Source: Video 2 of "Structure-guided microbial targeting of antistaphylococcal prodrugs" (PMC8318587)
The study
The authors ask which Staphylococcus aureus esterases can remove the ester groups that mask prodrugs, which ester structures these enzymes and serum accept, and how ester choice affects activation inside live bacteria.

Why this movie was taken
It is one of four movies, each with a different pro-fluorescent ester substrate; this one uses 3C, from the all-carbon chain series. Live S. aureus (strain not stated for this experiment) sit in a microfluidic chamber at 37°C. Green is the GFP-filter channel: the substrate becomes fluorescent (fluorescein) when an esterase cleaves it; cells also have weak intrinsic autofluorescence. Buffer (PBS) flows first; from 10 min the flow is switched, over about 2 min, to buffer with 10 µM substrate and 1% DMSO. The label "+ 3C" marks substrate. Single panel, 100x objective, constant exposure. Images were taken every 2 min; the printed clock runs from 0 to 36 min. Scale bar 5 µm.

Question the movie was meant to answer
Does fluorescence in the bacteria change after 3C is supplied, and if so how fast and how uniformly from cell to cell?

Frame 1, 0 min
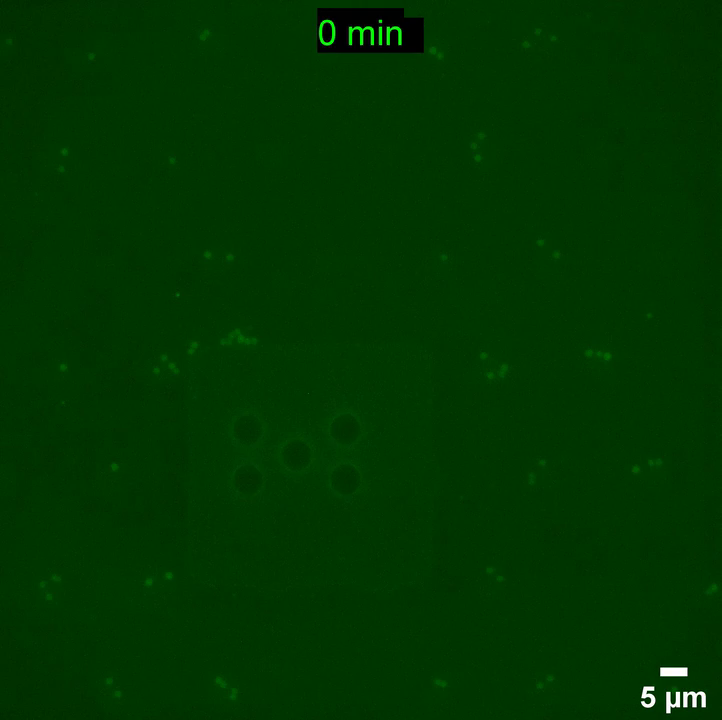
The *Staphylococcus aureus* cells are at baseline: PBS is flowing, no 3C has arrived, and their esterases have no fluorogenic substrate to cut. Each coccus, about 1 µm across, shows only a faint signal just above the background, which fits intrinsic autofluorescence, probably largely from oxidised flavins. The cells sit singly, in pairs and in small clusters, as expected for a coccus whose daughters often stay attached after division. The five much larger round shapes are most likely chamber structures, not cells.

Each bacterium is a small reaction vessel. A porous peptidoglycan wall surrounds a membrane that largely excludes charged molecules, and the cytoplasm holds esterases; work from this study identified GloB and FrmB as prodrug-activating ones. Esters hide a compound's polar groups so that it can cross the membrane, and cleavage then exposes the active form inside. 3C mimics this with fluorescein as the cargo, so a cell should brighten only after substrate has entered and been hydrolysed. The signal will therefore combine uptake, esterase activity and product retention. Hydrolysis itself needs no ATP, so cells in nutrient-free PBS could still perform it.

Baseline signals differ only modestly between cells, giving a usable reference for later cell-to-cell variation.

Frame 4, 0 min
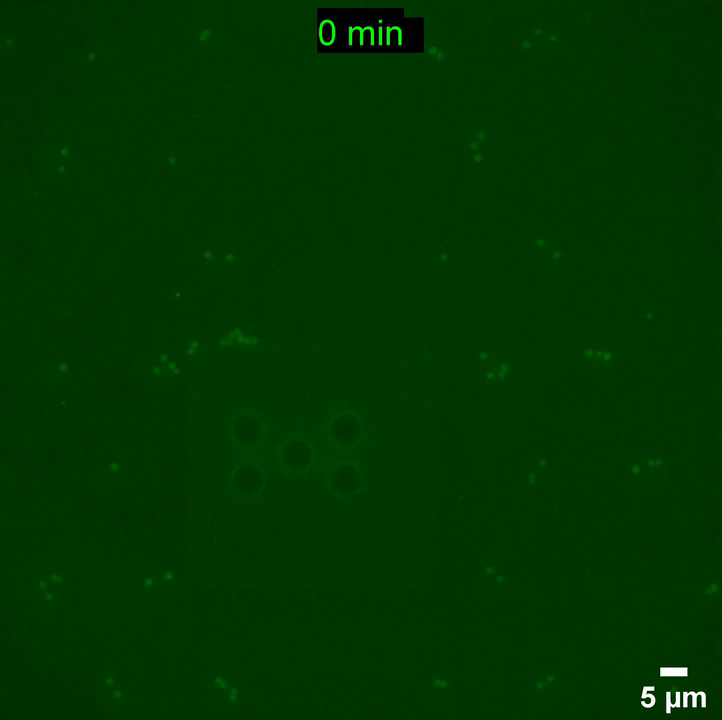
The cocci remain in their substrate-free resting state: each keeps the same faint signal and the same neighbours, and no cell brightens, moves or divides. The clock still reads 0 min and images were taken every 2 min, so this is probably the same exposure held on screen. It therefore cannot show whether autofluorescence is stable over time or whether PBS flow affects the cells. That test must come from the remaining time points before 3C arrives at 10 min.

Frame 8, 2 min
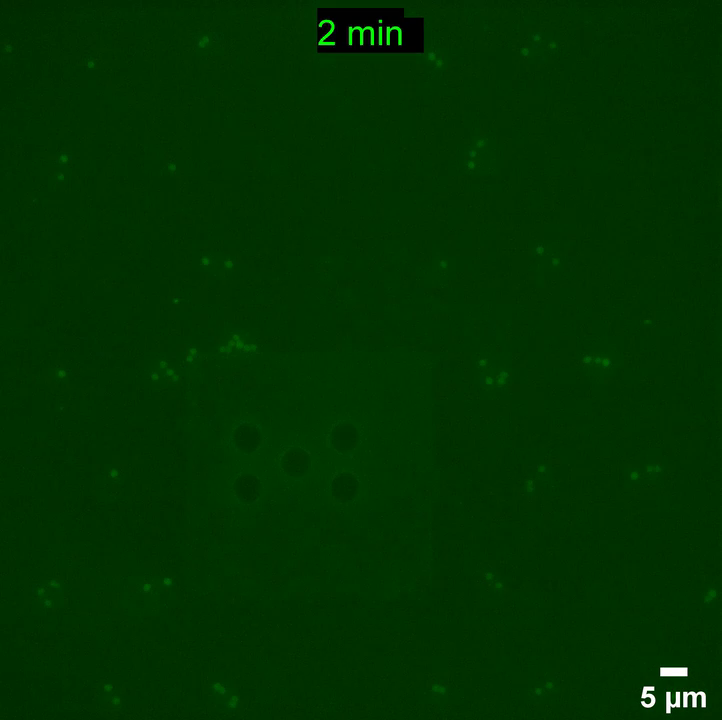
The cocci stay at rest through this first true interval. Without 3C their esterases release no fluorescein, and each cell keeps about the same faint glow it had at 0 min. The autofluorescent pool, probably flavins, is therefore roughly steady over 2 min: one exposure has not visibly bleached it, and PBS flow has not noticeably changed it. Slow drift over several minutes is still untested.

The cells also hold their places relative to one another, and pairs, chains and the larger cluster keep their arrangement. The common shift of about one cell width is shared by the chamber structures, so it is stage drift, not movement by this non-motile species. The bacteria are evidently held firmly against the flow, so the same individuals can be followed once 3C arrives.

No cell visibly divides, but 2 min is too short to judge growth; without nutrients in PBS, little is expected.

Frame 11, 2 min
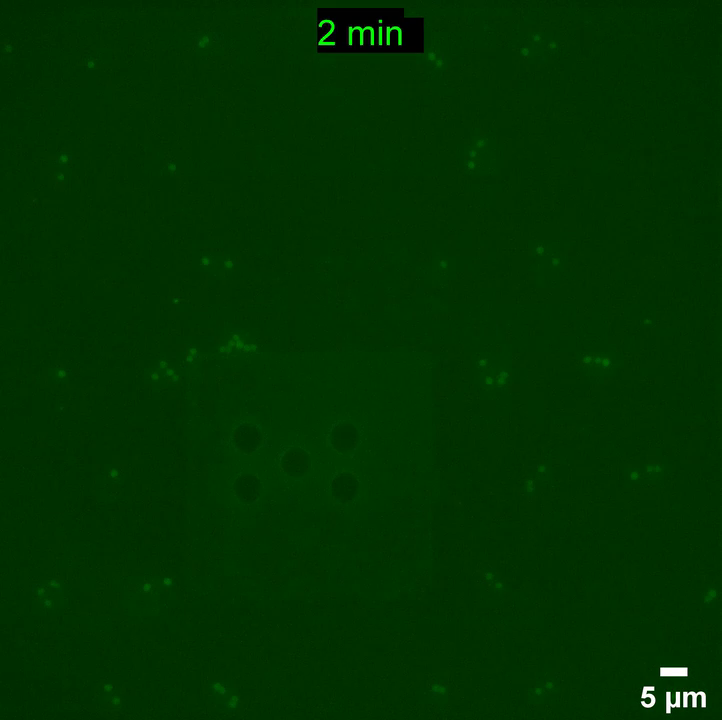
[clock 2 min] The cocci show no change: without 3C their esterases still have nothing fluorogenic to cut, and every single cell, pair and cluster keeps its faint autofluorescence and its place. The clock still reads 2 min, so this is almost certainly the same exposure held on screen, and it adds no biological time. It therefore says nothing new about bleaching, flavin redox state or growth. The baseline still rests on two real time points, 0 and 2 min, and the exposures up to the switch at 10 min must show whether the cells' own signal drifts before substrate reaches them.

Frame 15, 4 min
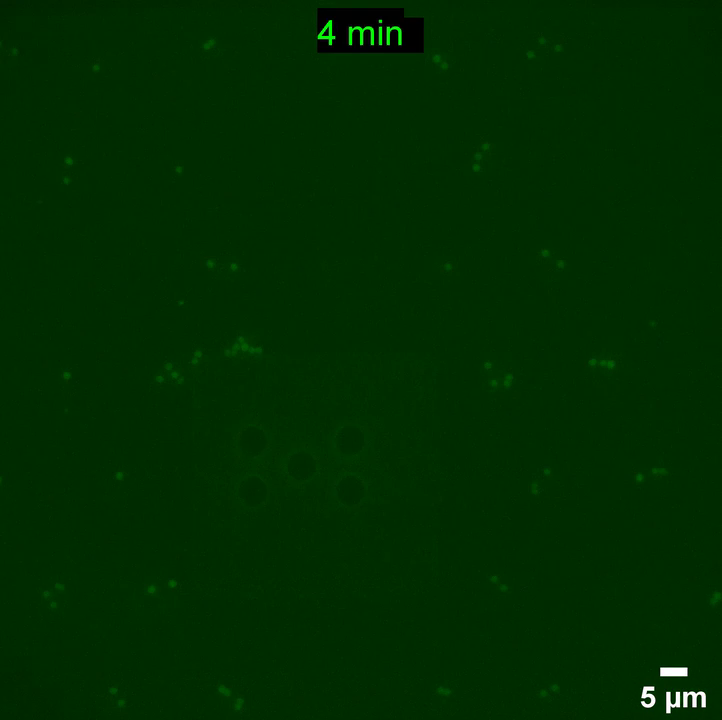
The cocci remain in their resting, substrate-free state. With 3C still 6 min away, their esterases have released no fluorescein, and no cell brightens above its faint autofluorescence. The surroundings, including the area around the chamber structures, have dimmed slightly, but the cells still stand out about as clearly as before. That dimming therefore probably comes from the chamber or illumination rather than from a change in the bacteria's flavins, though a small loss of cell signal could be hidden within it.

Three real time points now support a baseline without a rise, so neither PBS flow nor repeated excitation makes the cells brighten by itself. Singles, pairs and the larger cluster keep their arrangement while the whole field drifts by about another cell width, which again indicates firm attachment. No coccus visibly divides; even in rich medium *S. aureus* typically needs over 20 min per doubling, so 4 min in PBS says little about viability.

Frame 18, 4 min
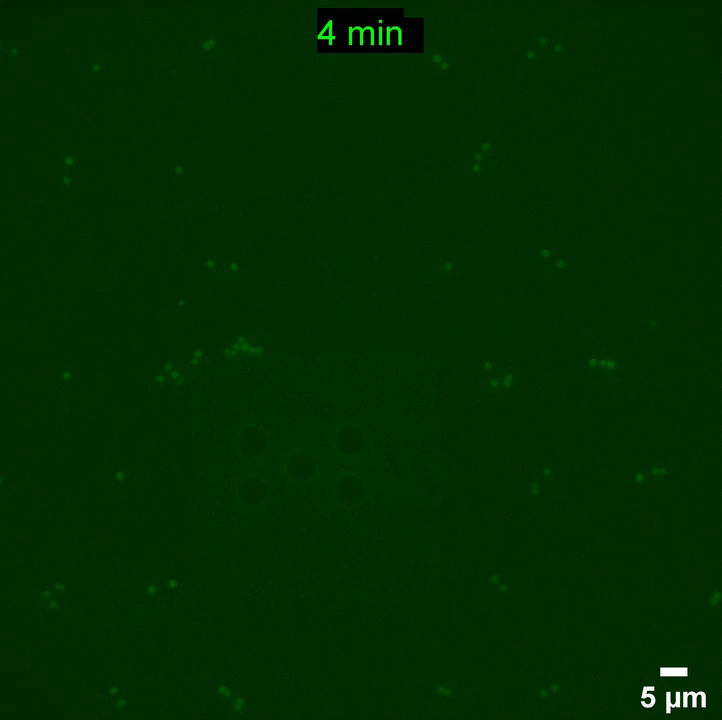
The cocci show no change: without 3C their esterases still have no fluorogenic ester to cut, and every single cell, pair and cluster keeps its faint autofluorescence and its exact place. The clock still reads 4 min, so this is almost certainly the same exposure held on screen, and no biological time has passed.

It therefore adds nothing about flavin bleaching, the effect of PBS flow or growth. The baseline still rests on three real time points, 0, 2 and 4 min, and the remaining exposures up to the switch at 10 min must show whether the cells' own signal stays flat until substrate reaches them.

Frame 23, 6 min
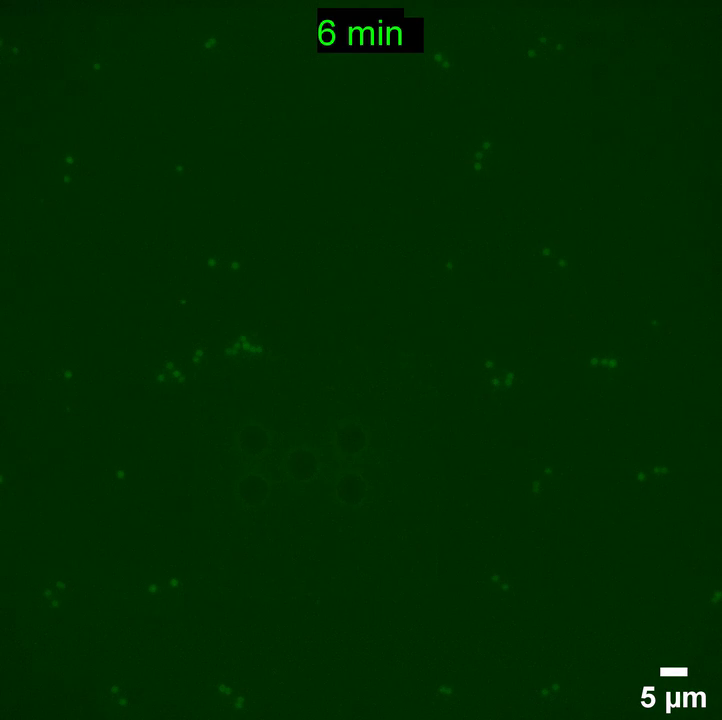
The cocci remain at rest at 6 min, still without 3C, so their esterases have released no fluorescein. Singles, pairs and the larger cluster all keep roughly the same faint autofluorescence, and the modest differences between neighbours persist. That fits a stable pool of intrinsic fluorophores, probably flavins, that differs a little from cell to cell, although depth relative to focus could add to the spread.

The glow around the chamber structures has weakened again and their outlines are fainter, while the cells have not visibly faded with them. This strengthens the earlier view that the dimming belongs to the chamber, perhaps through bleaching of its material or a slight focus change, and not to bacterial metabolism.

Four real time points now show no spontaneous rise. The cells keep their arrangement, with only a small shared drift, and none visibly divides.

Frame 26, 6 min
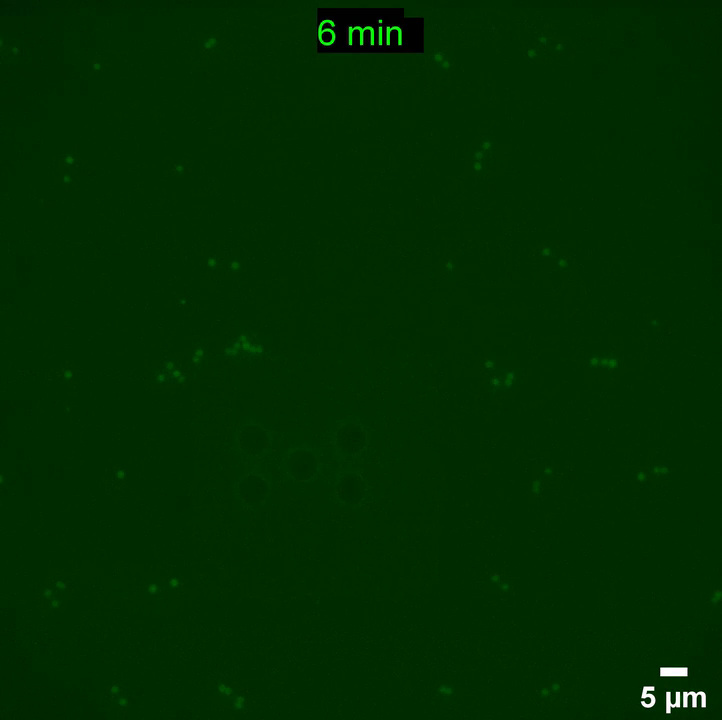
[clock 6 min] The cocci show no change: 3C has not yet been supplied, so their esterases still release no fluorescein, and every single cell, pair and cluster keeps its faint autofluorescence and its place. The clock still reads 6 min, so this is almost certainly the same exposure held on screen, and no biological time has passed.

It adds no evidence about flavin stability, growth or the effect of PBS flow. The baseline still rests on four real time points, from 0 to 6 min, and the exposures still to come before the switch at 10 min must show whether the cells' own signal stays flat until substrate reaches them.

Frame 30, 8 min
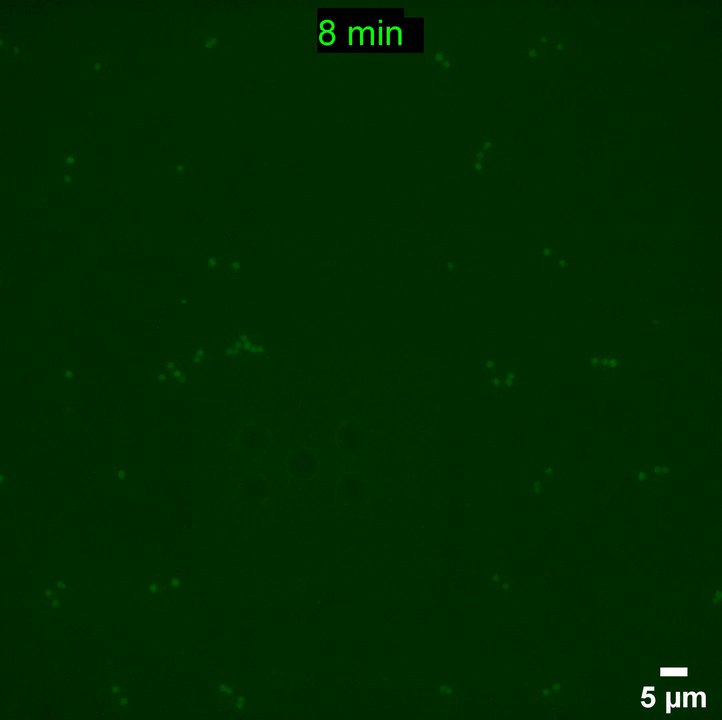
The cocci are still in their resting state at 8 min: 3C has not been supplied, so their esterases have released no fluorescein and no cell brightens. Singles, pairs and the larger cluster keep their faint autofluorescence. Some cells look very slightly fainter than at 6 min, but the difference is no larger than the scatter between exposures. If it is real, mild bleaching of flavins or a small focus change would explain it better than metabolism, since the chamber outlines have also weakened again.

Five real time points now give a baseline that is flat or drifts slightly downward. This matters for the switch at 10 min: neither PBS flow nor repeated excitation pushes the signal up, so a clear later rise would point to the substrate solution.

The cells barely shift, keep their neighbours and show no visible division, so they remain firmly held and can be followed individually.

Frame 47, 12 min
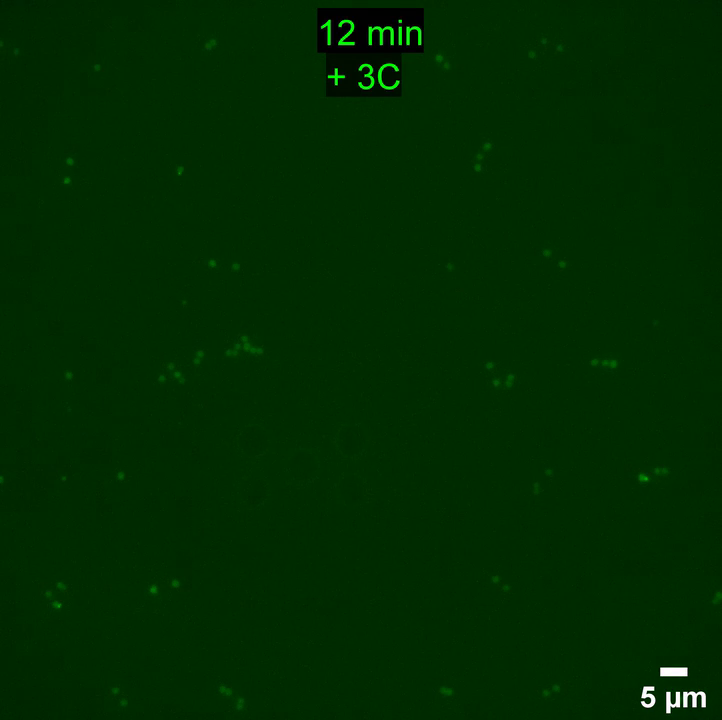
Substrate is now reaching the bacteria, and almost every coccus gives a first, small response. At 10 min the cells were still at baseline. By 12 min, as the switch to 3C finishes, nearly all are slightly brighter, typically by about a fifth. That is larger than the few per cent they drifted between earlier exposures, and it reverses a slow decline. In any one cell the rise is marginal, but across the population it suggests that 3C has begun to cross the membrane and that esterases are releasing fluorescein.

The most conspicuous change is local: a few cells, including one single coccus and members of two small groups, gain a bright point much smaller than the cell, often at its edge. Freed fluorescein would be expected to spread through so small a cytoplasm in well under a second, so these points are probably not simple cytoplasmic product. A similar point appears where no cell was visible, favouring poorly soluble substrate or other particles carried in and stuck, although local surface hydrolysis remains possible.

The surrounding fluid brightens by only a trace, so little free fluorescein is present outside the cells.

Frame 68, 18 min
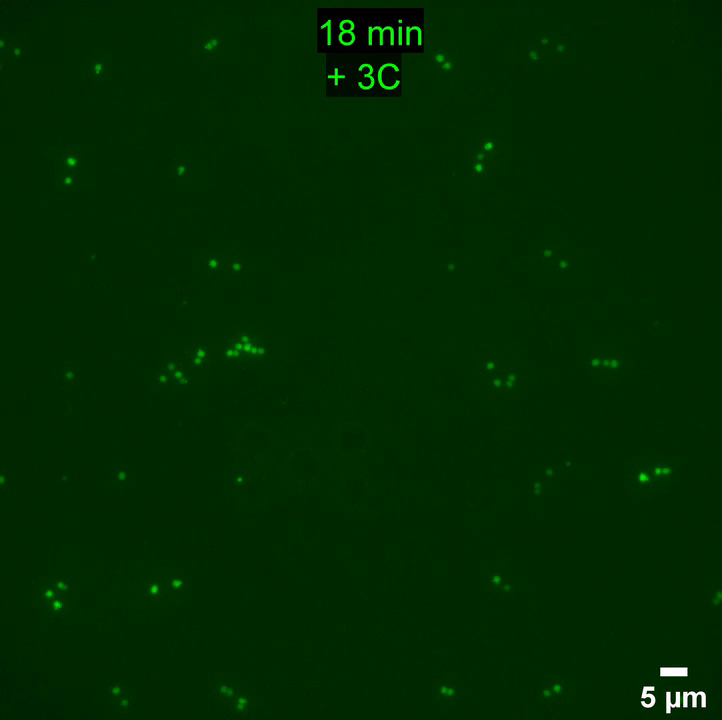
The cocci are now clearly activating 3C: from 14 to 18 min they brighten step by step across the whole cell body, and the typical cell reaches about three times its baseline. This supports the early rise at 12 min. The simplest reading is that 3C crosses the membrane and cytoplasmic esterases release fluorescein faster than it leaks out. With no plateau yet, hydrolysis or uptake is probably still limiting. The fluid stays dark, so product is concentrated in cells, although flow would also sweep away any that escapes.

Cells respond unevenly. In one trio the outer two become bright while the middle one stays dim, and the slowest singles and pair members have only about doubled while the fastest have risen fourfold or more. Touching neighbours share the same substrate supply, so differences in permeability, esterase content, efflux or internal pH are likelier causes, with focus contributing.

The bright point on one single coccus no longer stands out clearly from the brightening cell, so it may have faded or simply been outshone. New isolated points appear away from cells, favouring flow-borne particles over local hydrolysis.

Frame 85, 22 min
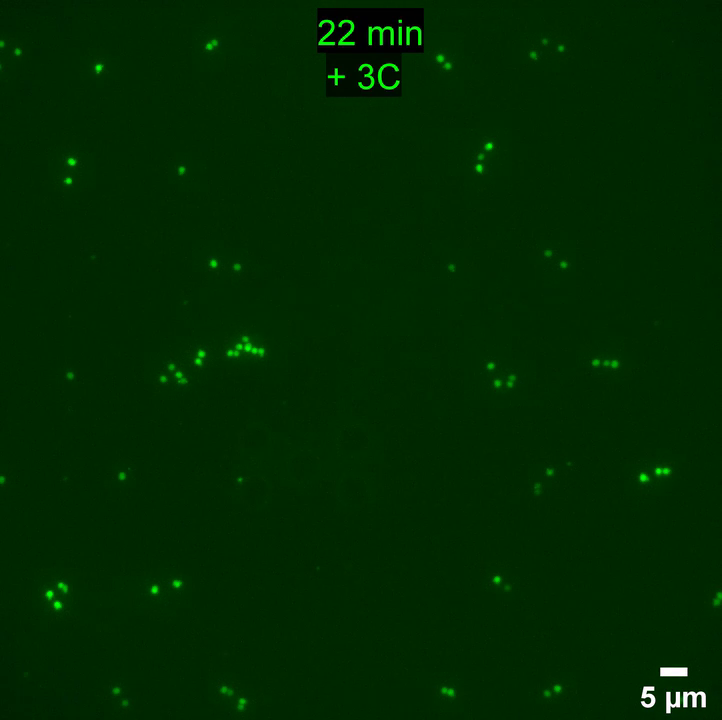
The cocci keep converting 3C into fluorescein without slowing: between 18 and 22 min the typical cell gains about another 40%, with the large cluster and the small groups beside it among the brightest. About 10 min after the switch there is still no plateau, so release continues to exceed leakage and bleaching. A gradual rise fits slow entry or slow hydrolysis, and this movie cannot separate the two. A few of the brightest cells now begin to reach the display ceiling, so their further gains may be hidden.

Cell-to-cell differences largely keep their order. The trio's middle coccus still lags its bright neighbours, and a few pairs remain dim. Slow cells do gain signal, including members of a loose trio, which fits a low rate of activation rather than none. A lasting ranking suggests stable differences in permeability, esterase content or retention, probably with some effect of focus.

The surrounding fluid stays dark. A small isolated point that arrived by 18 min persists but fades slightly instead of brightening like the cells, as expected for a stuck particle. No division is visible.

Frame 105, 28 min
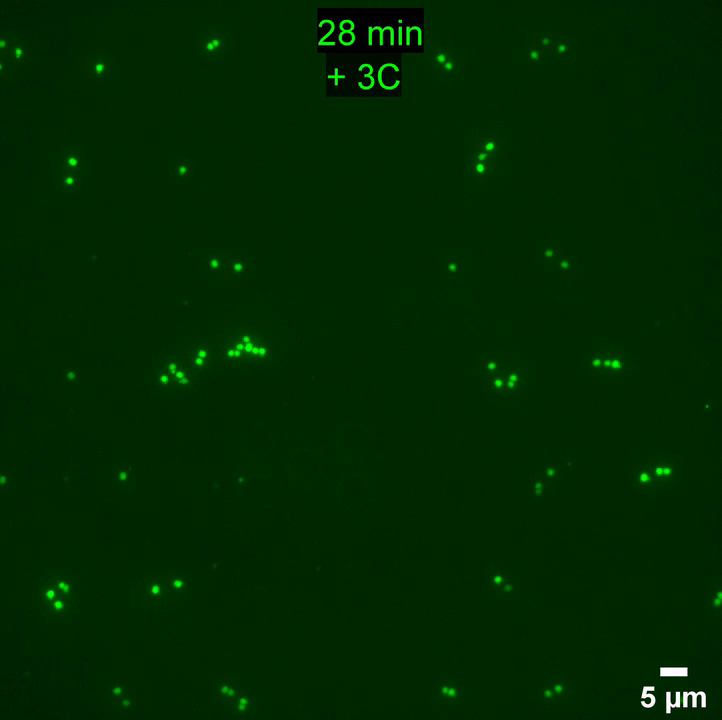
The cocci go on releasing fluorescein from 3C, and the gain from 22 to 28 min now comes partly from the slower cells. In one separated pair, the dimmer coccus climbs stepwise until it nearly matches its partner, which changes little. A lone coccus and the middle cell of the bright-ended trio also gain, and the large cluster brightens further. The brightest cells may be nearing a balance between production and leakage or bleaching, although display saturation could hide further increases.

This catching up qualifies my earlier reading of a lasting ranking: some cells seem to differ in how soon or how fast they convert 3C, rather than in how far they can go. Later entry or lower esterase activity would fit. Others, including one loose pair and the weaker member of another, remain dim, so heterogeneity persists 18 min after the switch.

The fluid stays dark, so product remains concentrated in cells. A new isolated point away from any coccus again suggests a particle, and no division is visible.

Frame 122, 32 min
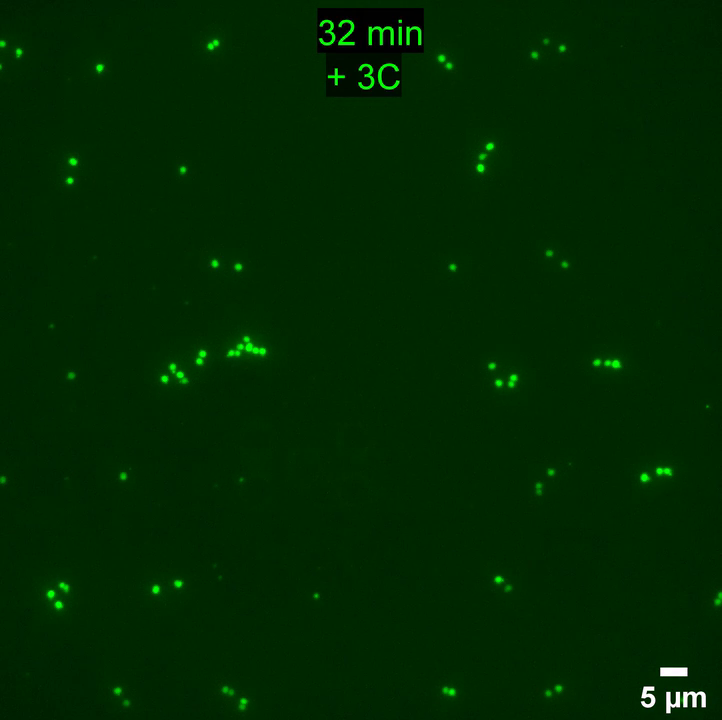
Conversion of 3C is now adding little net fluorescein per minute: from 28 to 32 min most cocci, including the large cluster and the bright-ended trio, hold nearly the same signal. About 20 min after substrate arrived, many cells may be close to a balance in which hydrolysis is matched by leakage and bleaching. Exhaustion of 3C is unlikely under continuous flow, but display saturation could hide gains in the brightest cells.

Slower cells still seem to gain slightly, including the weak partner of one pair and members of the dim loose trio, though the change is close to exposure scatter. They remain well below their neighbours, so catching up is incomplete and the population stays uneven.

A compact spot appears on bare surface by 30 min and stays put. Its abrupt arrival, unlike the stepwise brightening of resident cells, suggests something carried in by flow, either a particle or a loose coccus. The fluid remains dark, and no division is visible.

